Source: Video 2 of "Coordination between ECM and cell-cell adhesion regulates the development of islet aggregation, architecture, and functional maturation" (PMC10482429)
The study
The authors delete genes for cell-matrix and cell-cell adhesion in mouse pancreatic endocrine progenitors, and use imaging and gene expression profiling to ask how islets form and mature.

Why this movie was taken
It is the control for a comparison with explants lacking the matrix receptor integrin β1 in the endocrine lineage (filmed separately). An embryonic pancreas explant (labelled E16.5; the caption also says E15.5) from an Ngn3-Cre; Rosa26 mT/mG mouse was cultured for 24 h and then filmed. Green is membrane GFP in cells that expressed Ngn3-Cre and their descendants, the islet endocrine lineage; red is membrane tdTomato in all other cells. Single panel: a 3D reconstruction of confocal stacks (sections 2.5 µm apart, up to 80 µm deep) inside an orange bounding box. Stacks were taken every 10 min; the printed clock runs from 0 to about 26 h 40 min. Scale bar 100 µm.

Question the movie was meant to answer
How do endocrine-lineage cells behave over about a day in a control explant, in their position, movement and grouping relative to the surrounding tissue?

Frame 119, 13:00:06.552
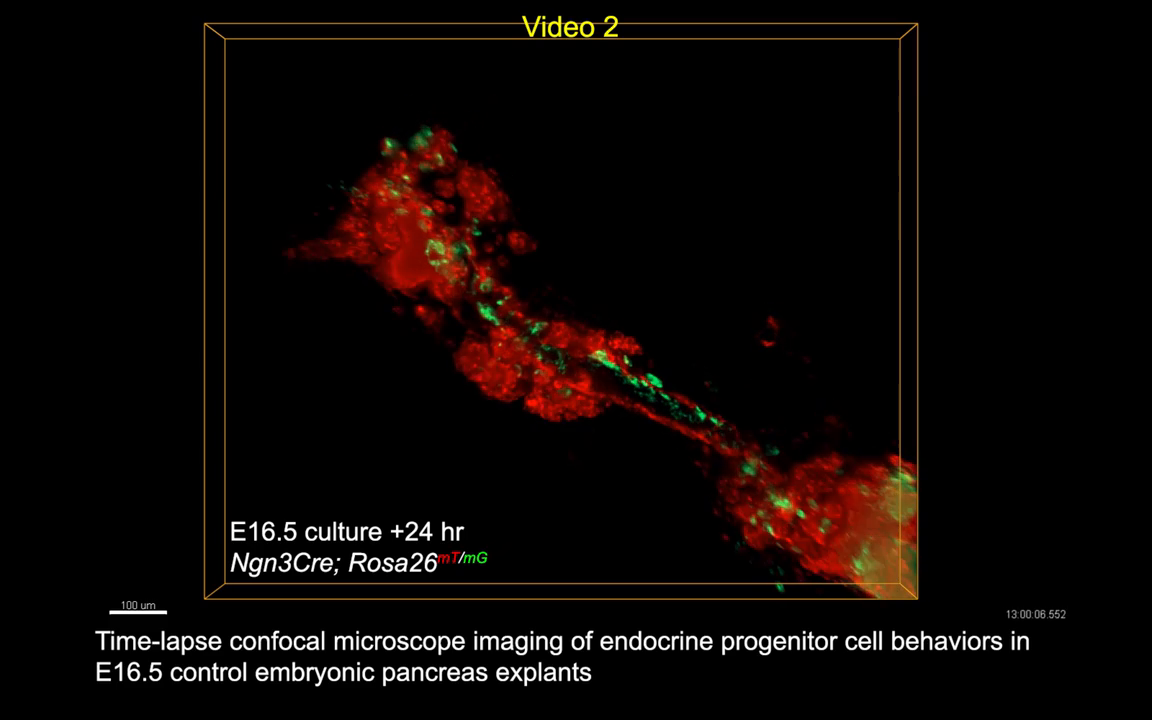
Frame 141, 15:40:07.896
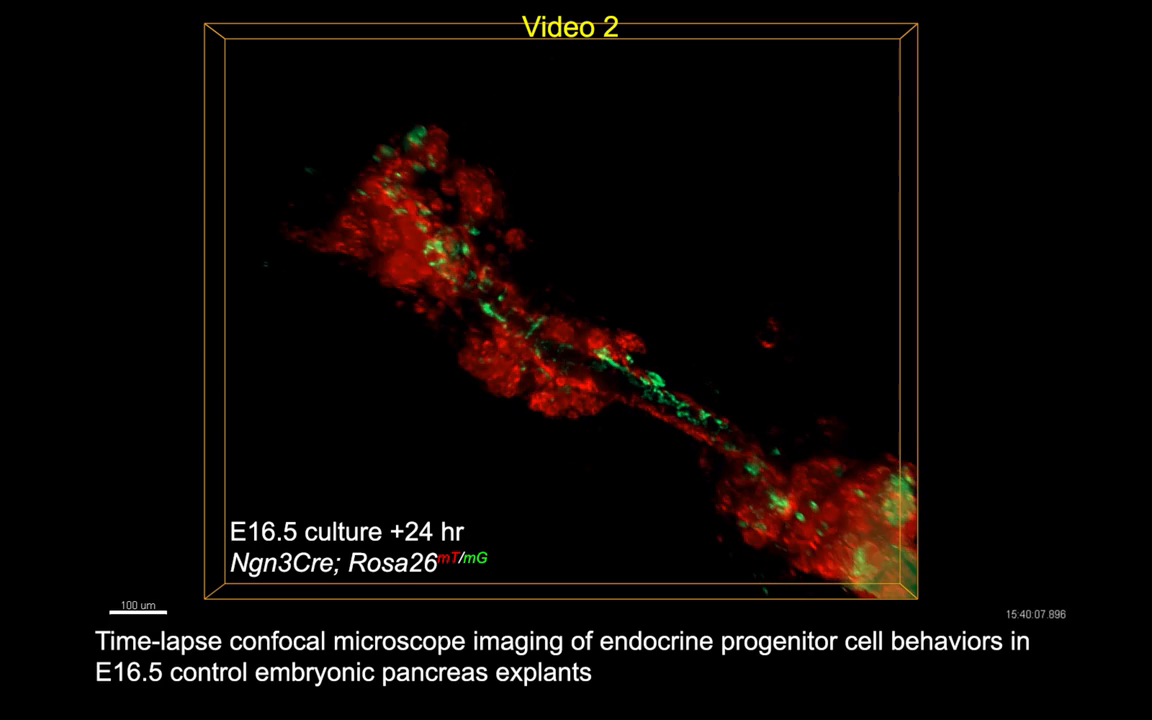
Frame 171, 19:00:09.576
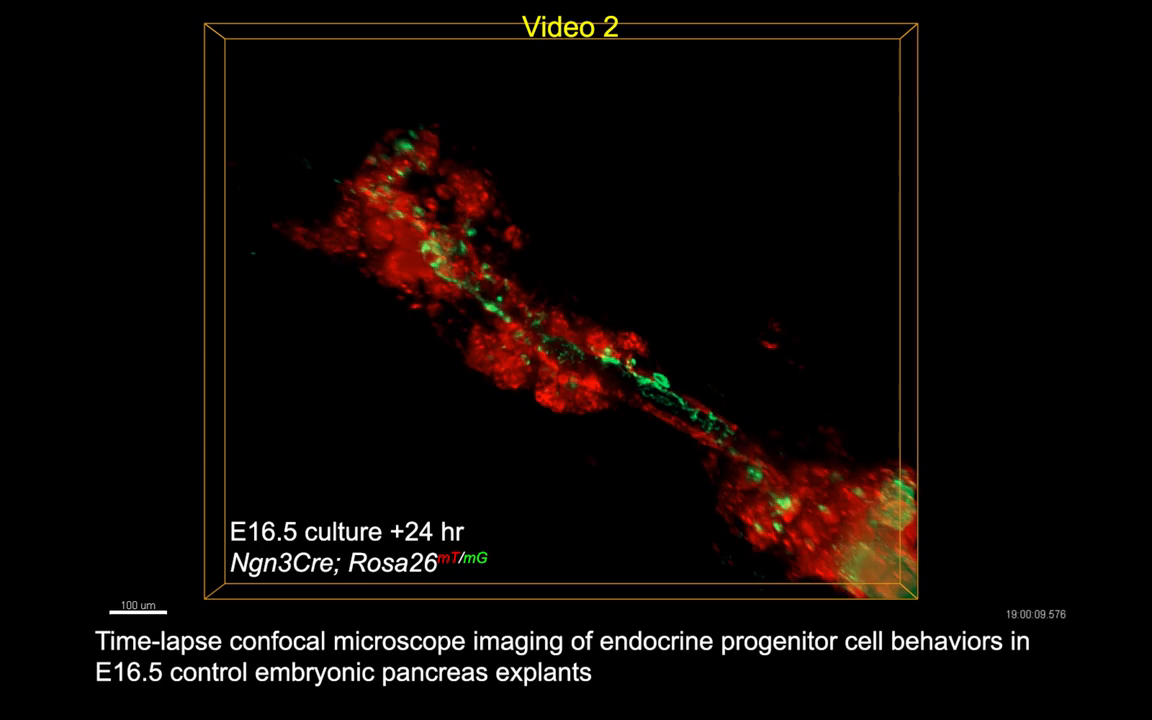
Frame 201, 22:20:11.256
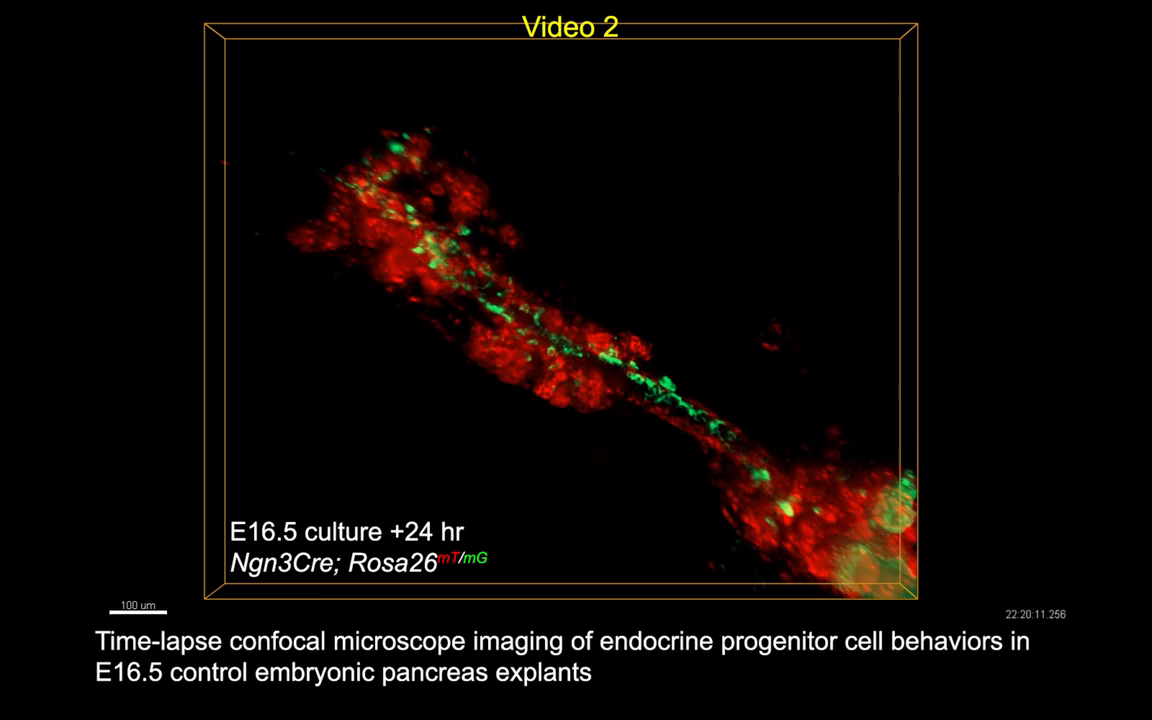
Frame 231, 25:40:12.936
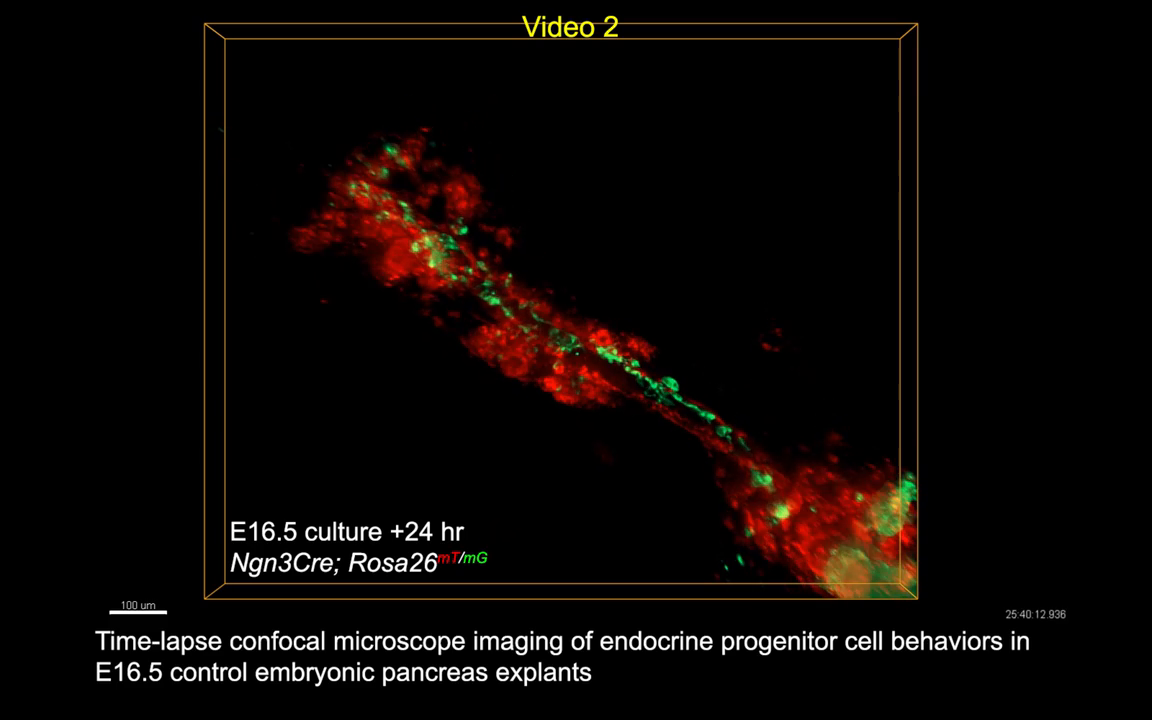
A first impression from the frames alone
The endocrine strand comes to lie along one side of the tdTomato cord with a dark gap between them. Frames: early GFP cells form a beaded file closely apposed to the cord. From about 10:40 a dark band separates the GFP strand from the tdTomato border on its outer side, and late in the movie the GFP strand forms one edge of the bridge with a dimmer tdTomato cord running parallel. Established knowledge: endocrine precursors can remain attached to the cord while budding from it as coherent sheets or peninsulas. Inference: the strand may be budding from one flank of the cord as a continuous strip, with unlabelled space or matrix between. This would be collective separation rather than single-cell exit. Rotation of the cord about its long axis, or fading of deep tdTomato, are alternatives.

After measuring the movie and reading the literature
Red signal clears around an islet-cell strand
In one filmed explant of mouse embryonic pancreas, red-labelled tissue fades from around a strand of future islet cells at about 7 to 12 hours, but the strand lies between two red borders in every frame, so the movie does not show it peeling off one side of a duct.

The tests that would show a strip budding from a duct cannot be run here: cross-sections, a duct marker, laminin and a second control film are all lacking. The interpretation therefore stays open, and part of the observation fails.

The reader saw a GFP endocrine strand come to lie along one side of a tdTomato cord, with a dark gap from about 10:40. With the bridge straightened, two red borders with a dimmer middle are present in 81 of 81 distinct frames, and GFP lies mainly between them. The upper border still lies outside the strand in at least half the columns in 49 of 50 late frames, although its share of columns falls from 0.89 to 0.56 by the end. The dark gap is already 8.5 px in frame 1, closes within about two hours, reopens and partly closes again. The share of the middle dark in both colours ends where it began, 0.28.

What is real is a loss of red from the middle. It is lower in 50 of 50 late frames than in any of 28 early frames, and falls gradually between about 7 and 12 h while borders and lobes hold or brighten and focus is steady. It falls in GFP-free pixels as much as in GFP cells, and in all three thirds of the bridge, so leftover tdTomato in recombined cells is not the main cause. GFP also shifts about 3 px towards the upper border. All this is one event in one explant.

The integrin beta-1 mutant film has a comparable bridge, with GFP between two red borders and almost no dark lane. That is one explant against one, with different contrast, so it cannot tie the lane to integrin.

Rotation remains possible. The distance between borders is unchanged, but a tubular sheath would look the same after turning. Opening of a lumen, spreading of matrix and stretching are untested, and neither red band has a known identity.

The paper pictures this same bridge at 0, 8, 16 and 24 h in Figure 2-figure supplement 1C, and says that control cells migrate and aggregate outside ductal cords. It does not comment on the lane. Linear arrays of endocrine cells beside ducts, and endocrine cords in the mouse embryo, are known. What is left as new is the timing of a local clearing in one bridge, so I score this low and as essentially in the source paper.

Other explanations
1. Rotation or tilt of the bridge, bringing a red layer over or away from the strand. For: fitted angle goes from about 23 to 31 degrees, and a GFP clump at the upper edge changes overlap. Against: distance between the bands is unchanged (24.5 px early, 25.0 late, rho 0.14), though a tube-like sheath would look the same after turning. Not excluded; 25-30%.
2. Bleaching, focus drift or display scaling. Against for 7-12 h: lobes and both borders flat or brighter, focus proxy steady. For late frames: both bands dim (87 to 63 and 42 to 30) while lobes do not, so the late picture may be partly loss of signal at the bridge. About 10% for the main change.
3. Leftover tdTomato decaying in newly recombined GFP cells. Tested in a check: GFP-free pixels lose as much or more red (29.7 to 11.1) than GFP pixels (16.0 to 9.1), so it is not the main cause. Part of the fall in GFP pixels may be this, or may be masking by the renderer. About 10%.
4. Opening of a lumen or matrix-filled space. Compatible with a lane dark in both colours; no marker; the lane's return to its starting share speaks against steady growth of a lumen. Untested.
5. Stretching of the bridge thinning its interior. Compatible with straightening; length not measured.

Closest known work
Nearest opened: PMC10482429 (passages). Same bridge pictured, outward migration and aggregation outside cords stated. Left as new: only the measured clearing of red between the borders at about 7-12 h, in one explant.
PMC7546031 (passages): zebrafish; endocrine cells form linear arrays and small clusters beside the duct without leaving it. It cites Sharon 2019 for mouse precursors staying attached to each other and the duct as they bud, which is the first reader's idea.
PMC6705176 (Sharon 2019): could not be opened; known here only through citations.
PMC2770846 (passages): branched endocrine cords in mouse embryos, interconnected islets along large vessels in neonates; same geometry, no time-lapse in the passages read.
PMC2628879 (passages): delamination then Rac1-dependent movement away from ducts; cites budding with basal lamina intact.
PMC7541446 (passages): lineage tracing; progenitors stay associated with ducts after egression.
PMC11269303 (passages): miR-7 and delamination; no strip described.

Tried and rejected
Straightening on the midline of the whole mask jumped between frames. A quadratic edge fit was unstable in some frames (tilts of 35-40 degrees), so numbers come from the robust line fit. The reference-lobe ratio in a check returned no value and was redone in a check. Registration in a check gave zero shift for every frame shown, so it is not evidence about drift. One script failed. Residual tdTomato in GFP cells was considered as the cause and rejected as the main one. The mutant comparison used a different axis fit and a differently scaled display, so only presence or absence of a lane is compared.

